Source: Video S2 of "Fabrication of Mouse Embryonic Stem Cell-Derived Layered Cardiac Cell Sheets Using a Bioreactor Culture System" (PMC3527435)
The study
The authors grow mouse embryonic stem (ES) cells as embryoid bodies (EBs, suspended cell aggregates) in a stirred bioreactor without leukemia inhibitory factor, and test the system as a source of heart muscle cells for tissue engineering.

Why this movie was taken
It is part of the check on EBs made in the bioreactor. After 3 days of stirred culture, EBs were seeded onto gelatin-coated dishes and kept in adherent culture; the text refers to this movie at 7 days of adherent culture. The line is most likely EMG7, which carries GFP under the α-myosin heavy chain promoter, but no fluorescence is shown here. Single panel, greyscale transmitted light, no added treatment stated. The paper does not identify the individual structures in the field beyond EBs on a dish. The printed clock runs from 00:00:00.000 to 00:00:10.593, about 10.6 s. No scale bar is visible and the scale is not given.

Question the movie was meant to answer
What, if anything, changes in the attached EB and its surroundings over these seconds, where, and with what timing?

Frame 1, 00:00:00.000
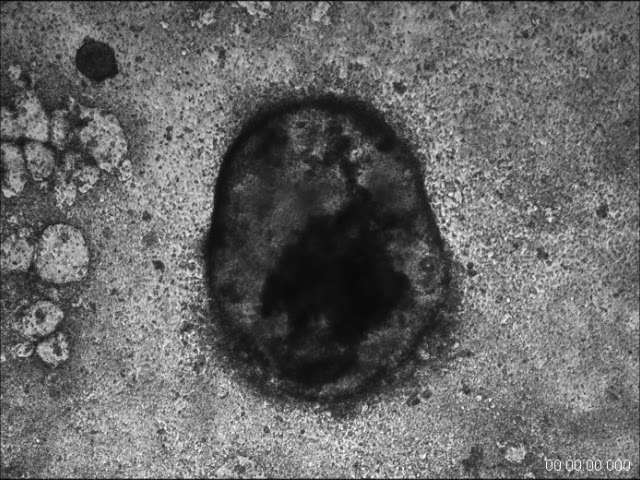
This is an embryoid body about ten days into differentiation, three in suspension and seven attached. Without LIF, mouse ES cells leave pluripotency and, in embryoid bodies generally, produce derivatives of all three germ layers, including mesoderm that can become cardiomyocytes. Early cardiomyocytes are often spontaneously active: membrane pacemaker currents and sarcoplasmic calcium release trigger action potentials, gap junctions spread them, and calcium drives actomyosin shortening that tugs on passive neighbours. Ten seconds suits a test for such contraction, since migration, division and growth are far too slow to show.

The body remains a thick, rounded mound, and a continuous carpet of cells, probably its outgrowth perhaps merged with that of other bodies, covers the surrounding dish. Its tissue is uneven. An irregular mass stops nearly all transmitted light, so it is probably densely packed cells, perhaps with dead material in the core, while the more translucent tissue around it, bounded by a smooth rim, may be partly cystic. Off to one side, clustered rounded, translucent compartments could be fluid-filled cysts or thin patches in the carpet; a small compact aggregate sits near them.

Opacity does not identify cardiomyocytes, and a single frame cannot reveal contraction, so the position, rhythm and reach of any activity remain open.

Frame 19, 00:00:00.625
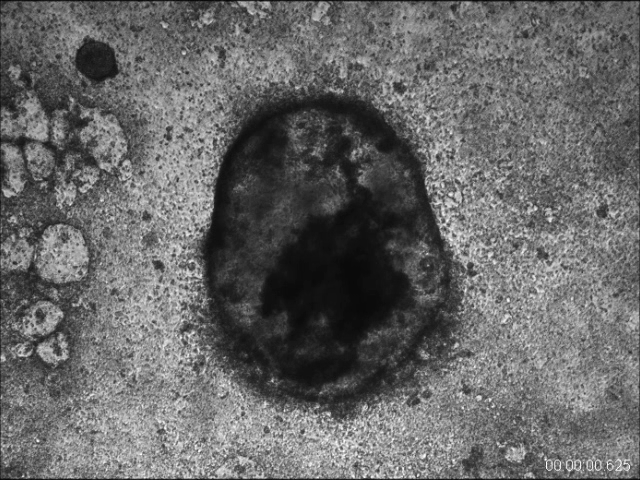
The embryoid body opens the recording already shortened and relaxes within the first third of a second. Its interior is displaced at 0.000 s and most displaced at 0.140 s; by 0.265 s about four fifths of that has gone, and the rest fades slowly up to 0.625 s. As the body lets go, the dense mass slides back from the broad end toward the centre and the translucent tissue against its border lightens again. Distant carpet, cyst-like compartments and the small aggregate stay put, so the movement belongs to the body.

This speed excludes migration or growth and fits cardiomyocytes relaxing. In such cells generally, SERCA and the sodium-calcium exchanger clear cytosolic calcium, cross-bridges detach, and stretched tissue recoils; the fast return would be force decay and the slow tail viscous recoil of the thick body. The displacement is only about half a percent of the body's width. One relaxation without its onset does not yet show a rhythm, so repetition is the test.

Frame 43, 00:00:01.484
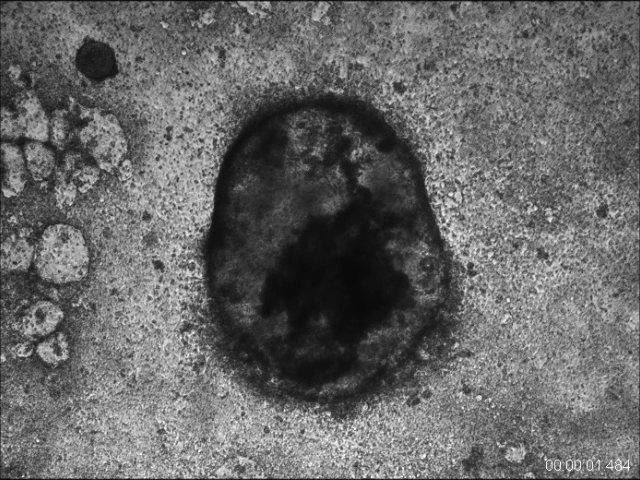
The embryoid body makes a complete beat. It rests until 1.062 s, is strongly contracted at 1.156 s, peaks near 1.265 s and has lost about four fifths of the movement by 1.375 s. The dense mass is carried toward the broad end by a little over half a percent of the body's width, while tissue at the narrow end moves the opposite way and both flanks move inward. The body is therefore squeezed across its middle and bulges toward its ends, as if contractile tissue ran across or around it. The distant carpet, cyst-like compartments and small aggregate do not follow.

Onset within 0.1 s and recovery in about 0.2 s more fit an action potential that releases calcium and shortens coupled cardiomyocytes. This repeats the displacement with which the recording opened, about 1.1 s earlier, so spontaneous beating is now the best reading, and slow fluid movement in a cyst is unlikely. The dense mass moves most, but it may only be dragged along, so the active cells are not yet located.

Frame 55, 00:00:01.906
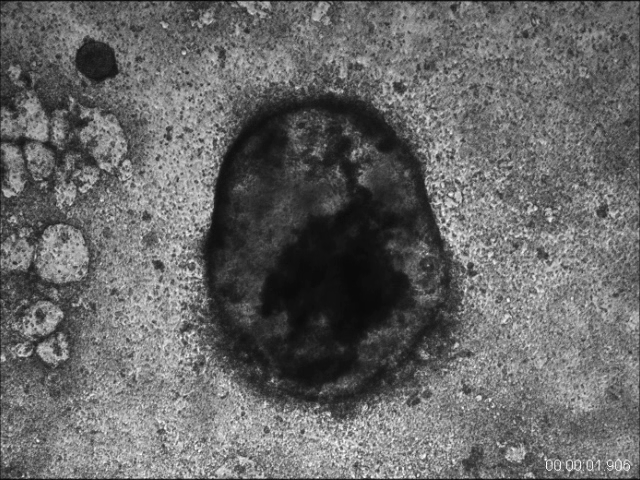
The embryoid body is in its pause between beats for all of this interval. The last tenth of the displacement drains away up to 1.906 s as the dense mass creeps back to its resting place, and no new movement starts.

A fast release followed by a slow creep of several tenths of a second suggests two processes. The cardiomyocytes probably finish relaxing early, and the thick, viscous tissue they deformed recoils more slowly. In early cardiomyocytes generally, pacemaker current and spontaneous calcium release depolarise the membrane during such a pause until it reaches threshold. If the first interval of about 1.1 s holds, the next beat is due near 2.3 s.

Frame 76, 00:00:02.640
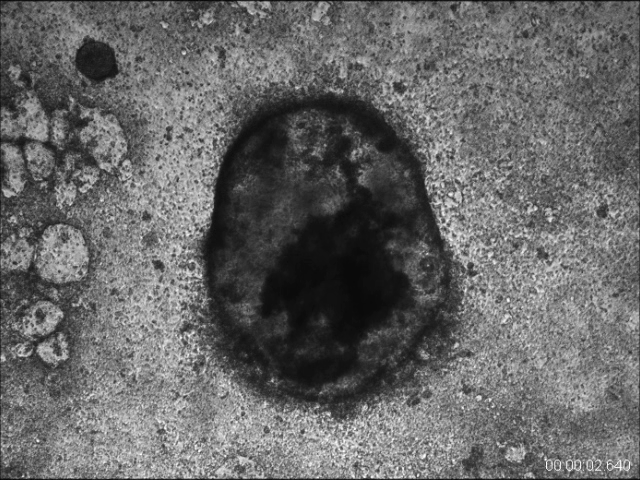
The embryoid body beats again, almost exactly on time. It is at rest up to 2.125 s, barely displaced at 2.234 s, fully contracted at 2.328 s, a little over half contracted at 2.437 s and nearly relaxed by 2.531 s. The pattern repeats: the dense mass is carried toward the broad end, the narrow-end tissue moves away from it, and the flanks draw inward. Three contractions about 1.1 s apart suggest a regular pacemaker at somewhat over 50 per minute.

The same sites moving the same way at the same strength point to one group of cardiomyocytes driven together, most likely through gap junctions, and not to scattered cells twitching independently. The rim yields only slightly, and distant carpet does not follow. Passive tissue and the anchorage of the body to the dish probably absorb most of the pull. The cell type remains inferred from the spontaneous rhythm, since no marker is shown.

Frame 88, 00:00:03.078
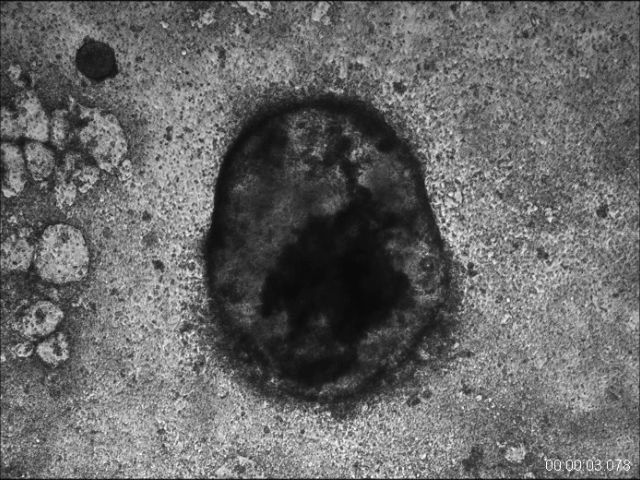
The embryoid body rests between beats, the last few percent of its displacement decaying away up to 3.078 s. A tiny nudge near 2.9 s shifts the carpet as well as the body, so it comes from the stage or recording and not from contracting tissue.

This is the diastole-like phase of the cycle. If cardiomyocytes drive the beat, they are repolarised, their calcium is low and the tissue is returning to its resting length, while pacemaker cells drift toward threshold. The pause is long compared with the contraction: movement occupies roughly 0.3 s of each cycle and near-stillness the remaining 0.8 s or so. Spacing of about 1.1 s would bring the next beat at around 3.4 to 3.5 s.

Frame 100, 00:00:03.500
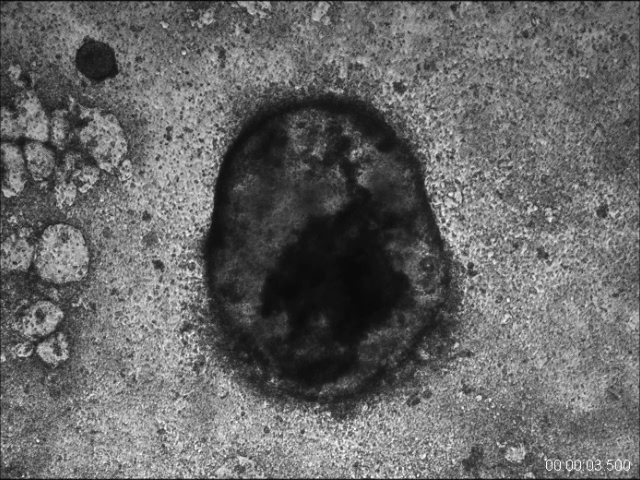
The embryoid body stays at rest until 3.390 s and is caught part-way into its next beat at 3.500 s. The movement does not start everywhere at once. Tissue on the flank beside the narrow dark strand has already covered about two thirds of its travel or more and the narrow end about half, while the dense mass and the flank facing the cyst-like compartments have covered only about a quarter to a third. The translucent patch against the mass has not yet darkened.

This order would fit a contraction that begins near the strand and spreads across the body over a few tens of milliseconds, as excitation passing between cardiomyocytes through gap junctions would. A stiff, heavy mass lagging behind active tissue could look similar. Onset comes roughly 1.2 s after the previous one, so the spacing is nearly regular, at about 50 per minute. The distant carpet, cyst-like compartments and small aggregate stay still.

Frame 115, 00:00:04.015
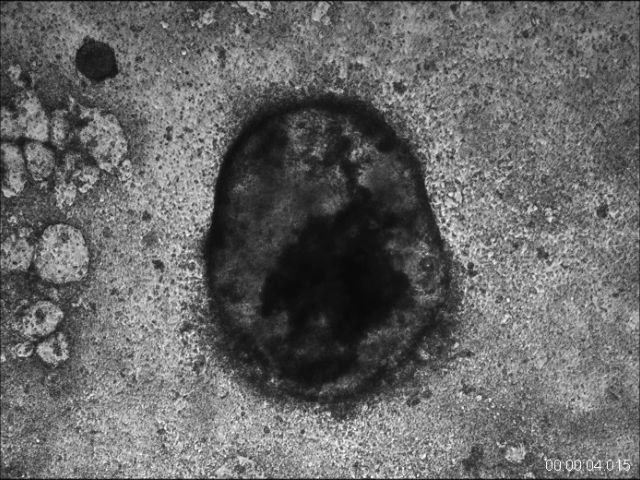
The embryoid body completes the beat that began at 3.5 s. It is fully contracted near 3.60 s, has lost about three quarters of the displacement by 3.703 s, and then recoils slowly to near rest at 4.015 s. The translucent patch against the dense mass, unchanged at onset, darkens only now as the mass and its overlying tissue shift, and it clears again as they return. The small gap in the mass brightens back to its resting level too.

A patch that darkens late and reverses fully is better explained by tissue sliding and thickening in the light path than by any lasting change. The shape of the cycle repeats that of the earlier beats: shortening in about 0.1 s, fast relaxation, then a slow tail. This is expected if calcium release and removal set the fast phases in the cardiomyocytes while the passive tissue sets the tail. The active cells seem to return the body to the same resting position each time.

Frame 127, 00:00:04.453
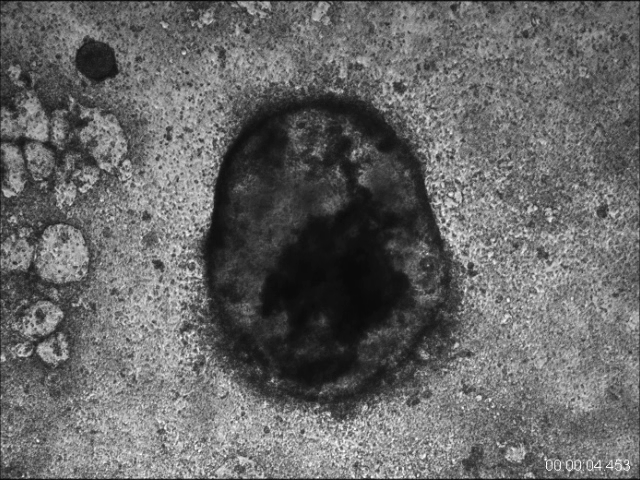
The embryoid body is at rest throughout this interval. The last trace of recoil disappears by about 4.3 s, and neither the dense mass nor the translucent tissue around it moves again before 4.453 s.

The quiet is again the pause between beats, in which cardiomyocytes would be repolarised with low calcium while pacemaker cells approach threshold. Recovery to a stable baseline shows that the beats do not fuse or build up tension in the body: the tissue has time to return to its resting length before the next one. With onsets so far 1.1 to 1.2 s apart, the next should come at around 4.6 to 4.7 s.

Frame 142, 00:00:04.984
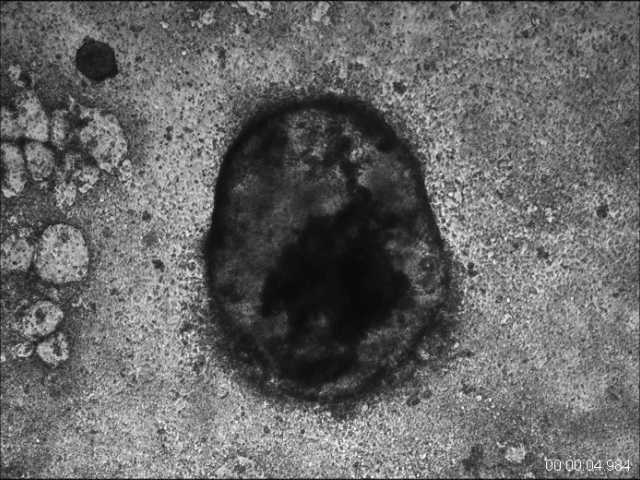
The embryoid body beats within the expected window. It is still at 4.656 s, fully contracted at 4.765 s, about two thirds contracted at 4.875 s and nearly relaxed by 4.984 s. The dense mass is again carried toward the broad end, with the flanks moving inward and the narrow-end tissue moving away. The rim yields only slightly and distant carpet does not move.

Relaxation is not quite simultaneous. At 4.875 s the translucent patch against the mass is still at its darkest, although most of the interior is already on its way back. That patch also darkened late in the previous beat, so the region probably runs slightly behind the rest throughout the cycle, because excitation reaches it later or because it is dragged passively. The four onsets from the second contraction onward are 1.1 to 1.2 s apart, about 50 per minute, which fits a stable pacemaker with only small variation.

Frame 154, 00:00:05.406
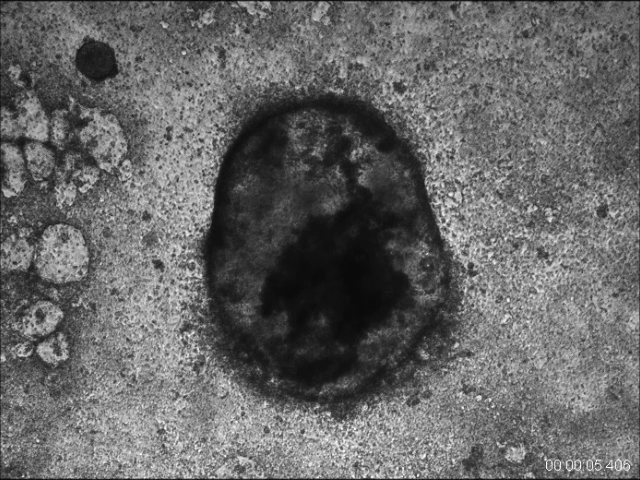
The embryoid body recoils and rests. The remaining tenth of the displacement fades steadily between 4.984 and 5.406 s, and nothing new begins in the dense mass, the translucent tissue or the rim.

The tail has the same length as after the earlier beats, so the passive tissue probably has stable stiffness and viscosity on this timescale, and the cardiomyocytes are not holding residual tension. If pacing continues at about 1.2 s, the membrane of the pacemaker cells should now be part-way through its slow depolarisation, and the next beat is due near 5.9 s.

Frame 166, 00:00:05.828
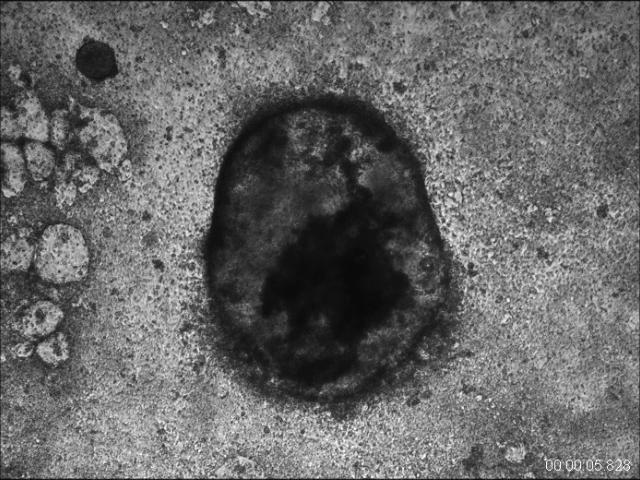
The embryoid body stays at rest throughout these 0.4 s. The displacement of its interior is now indistinguishable from the resting position, and the attached carpet and cyst-like compartments are equally still.

This is the late part of the pause, when recoil is over and only electrical activity, invisible here, would be advancing. In early cardiomyocytes generally, pacemaker current, calcium entry and calcium release from the sarcoplasmic reticulum together bring the membrane to threshold. The last onset was near 4.67 s, so the next contraction should follow within about a tenth of a second of 5.83 s if the rhythm holds.

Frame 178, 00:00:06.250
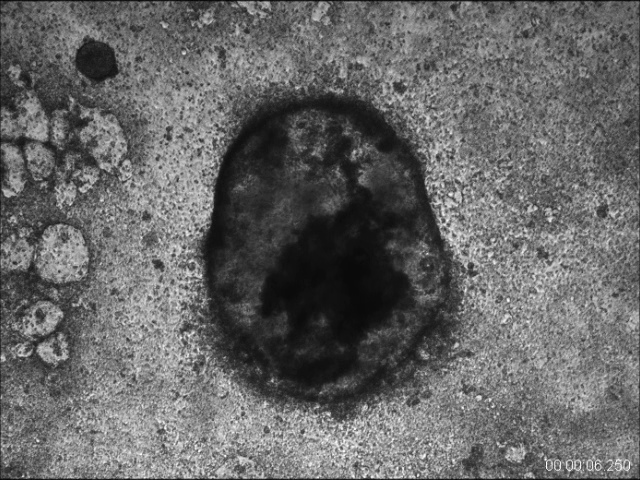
The embryoid body makes another full beat. It is rising at 5.937 s, fully contracted at 6.046 s, down to about a quarter of the displacement at 6.140 s and almost at rest by 6.250 s. At 5.937 s tissue on the flank beside the strand has again covered most of its travel, while the dense mass has covered less than half, the flank facing the cyst-like compartments about a third, and the translucent patch against the mass has not yet darkened.

The same order of movement in two beats caught at this phase makes it unlikely to be chance. It would fit a pacemaker region near the strand from which excitation spreads through coupled cardiomyocytes, although unequal mechanical lag in a thick body remains possible. The beat arrives about 1.2 s after the last. Its size matches the others, so the cells are probably recruited in the same number and with similar calcium release each time.

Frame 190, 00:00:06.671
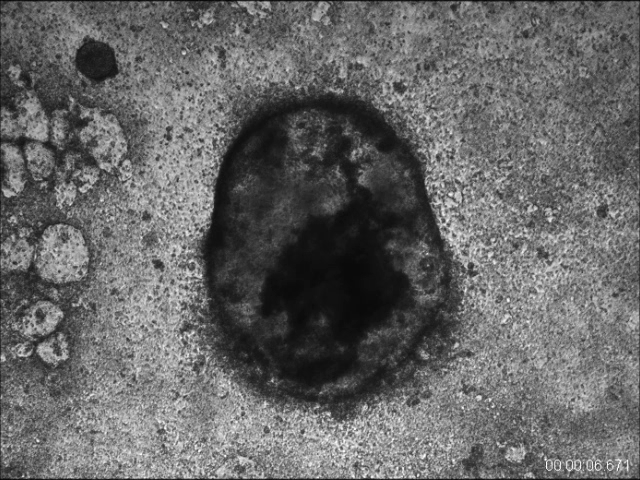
The embryoid body rests. The small remainder of the last beat decays to nothing by about 6.6 s, and the dense mass, the strand and the flanks then hold their resting positions.

No second movement follows the beat near 6.0 s, so there is no sign of after-contractions, which in cardiomyocytes generally can arise when calcium is released spontaneously between action potentials. If cardiomyocytes drive the body, their calcium handling therefore looks orderly at this scale, though small local events inside the thick tissue could be missed. At the present spacing the next beat is due near 7.1 s.

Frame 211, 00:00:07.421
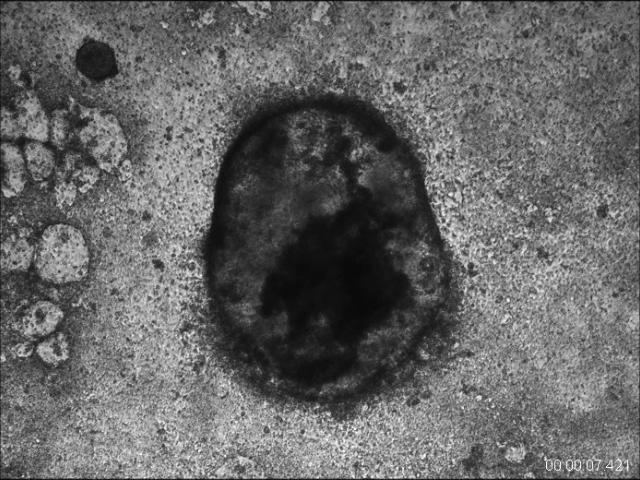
The embryoid body beats once in this interval. After resting until 6.984 s it is already well into contraction at 7.093 s, fully contracted at 7.203 s and about four fifths relaxed by 7.312 s, with only the slow tail left at 7.421 s. The dense mass travels toward the broad end and back, and both flanks move inward and out again.

At 7.093 s tissue beside the strand and the adjacent side of the mass have covered about 70 to 80 percent of their travel, while the flank facing the cyst-like compartments has covered about a third and the translucent patch has only begun to darken. This third beat caught during its rise shows the same lead and lag. Onset is about 1.15 s after the last, in keeping with pacing near 50 per minute. The rim gives only slightly, so tissue between the contracting region and the dish still takes up most of the strain.

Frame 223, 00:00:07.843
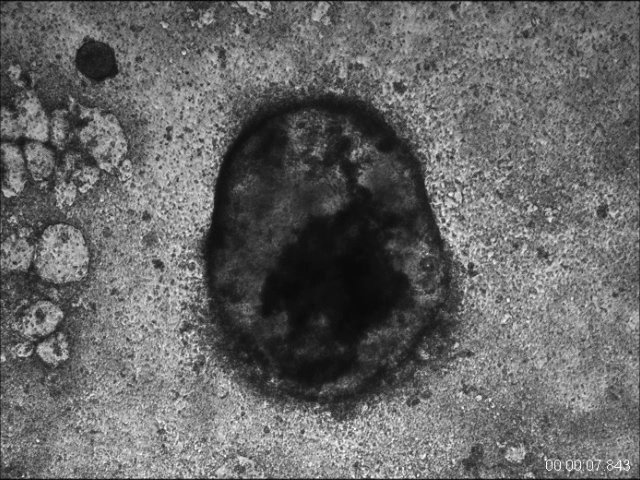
The embryoid body rests throughout this interval. The slow tail of the last beat drains away, and by 7.843 s the dense mass, its gaps and the translucent tissue are close to their resting positions without any new movement.

The pause has the same course as the earlier ones: early elastic and viscous recoil of the tissue, then stillness while pacemaker cells approach threshold. Onsets have been arriving every 1.1 to 1.2 s or so, near 50 per minute, so a beat at 7.8 s would have been early. The next should come at around 8.2 to 8.3 s.

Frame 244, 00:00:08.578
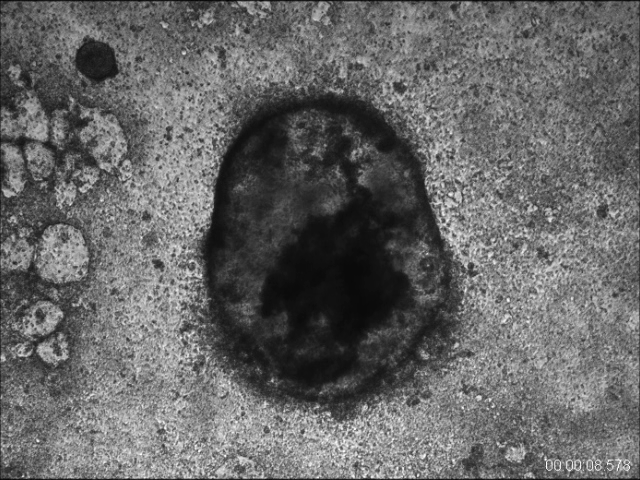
The embryoid body stays at rest until 8.265 s and then beats: it is fully contracted at 8.375 s, about two thirds contracted at 8.484 s and nearly relaxed by 8.578 s. The mass is carried toward the broad end, the flanks move inward and the small gap in the mass dims, and all of these reverse. The patch against the mass is again darkest at 8.484 s, later than the peak of movement elsewhere.

A rise from complete rest to full displacement within one 0.1 s step fits the abrupt, all-or-none triggering of electrically coupled cardiomyocytes, because graded fluid movement in a cyst would build up more slowly. The late patch repeats the lag seen near 4.9 s, so that side of the body is consistently last to shift and last to recover. The interval from the previous onset is about 1.2 s, so the rhythm remains nearly regular.

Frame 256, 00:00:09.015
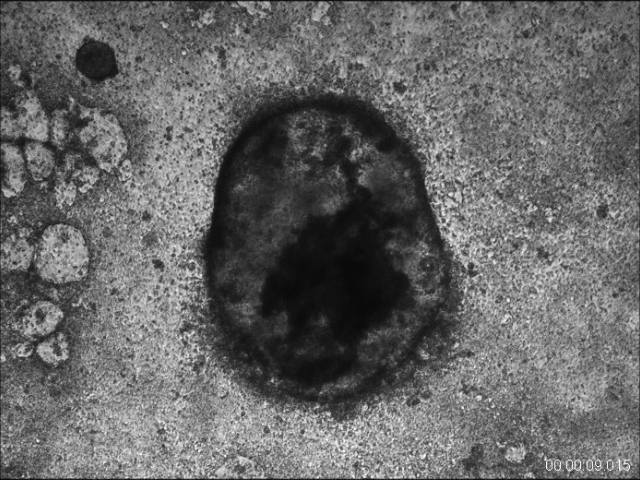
The embryoid body recoils and rests during these 0.44 s. About an eighth of the displacement remains at 8.578 s and this fades smoothly to a few percent by 9.015 s, with no new movement in the mass, the flanks or the rim.

If cardiomyocytes drive the beat, they have relaxed with their calcium low, the passive tissue is creeping back to its resting length, and pacemaker cells are drifting toward threshold. The pause keeps its usual form, so nothing suggests that the cells are tiring or that the rhythm is breaking up over these seconds. With the last onset near 8.28 s, the next is expected at around 9.4 to 9.5 s.

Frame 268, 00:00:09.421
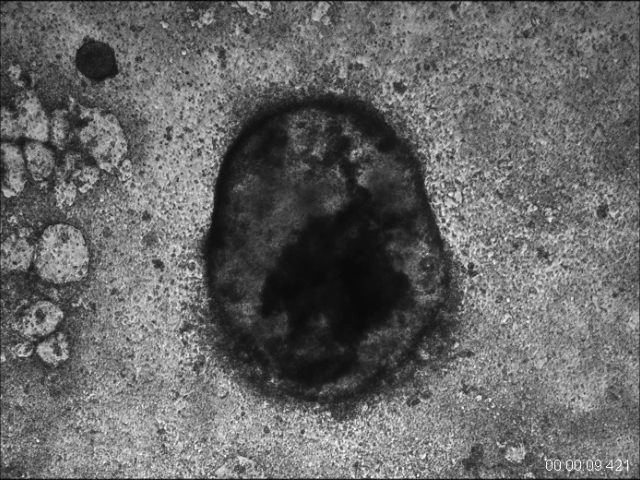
The embryoid body begins another contraction when expected. Its interior is at rest until 9.328 s; by 9.421 s it is about half contracted. Tissue on the flank beside the strand has covered some 85 percent of its travel, the dense mass about half, and the flank facing the cyst-like compartments about a third. The translucent patch against the mass has dimmed only slightly. Distant carpet and the cyst-like compartments hold still, so this is not a focus or stage shift.

The abrupt onset fits cardiomyocytes reaching threshold and shortening together through gap-junction coupling. The repeated lead beside the strand suggests that activity starts on that side and crosses the body within a few tens of milliseconds, though a difference in how fast stiff and soft parts respond cannot be ruled out. The onset is about 1.1 to 1.15 s after the last, near 50 per minute. No marker confirms the cell type.

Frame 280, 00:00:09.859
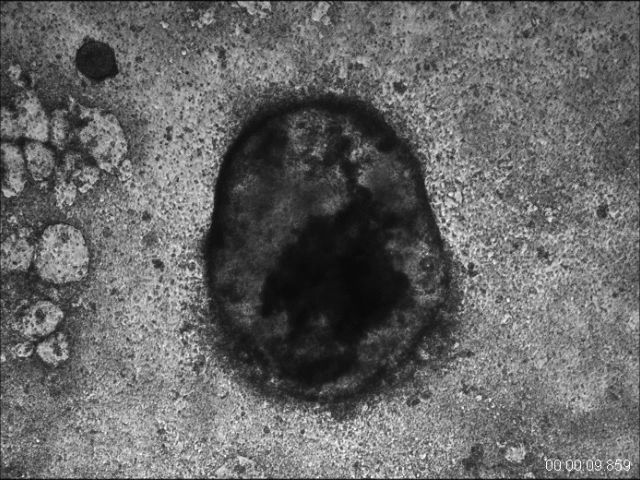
The embryoid body finishes the beat that began near 9.4 s. It is fully contracted at 9.531 s, about four fifths relaxed at 9.640 s, and back to within a few percent of rest by 9.859 s. The dense mass returns from the broad end, the flanks move outward again, and the small gap in the mass brightens back to its usual level. The translucent patch against the mass is the last to clear.

Reversal is complete, as expected when cardiomyocytes clear calcium, cross-bridges release and stretched tissue recoils. The body returns to the same resting position after each beat, so this is cyclic shortening and not a progressive rearrangement. The contraction is as large as the earlier ones, so neither strength nor rhythm has visibly run down. Another onset is due near 10.5 to 10.6 s.

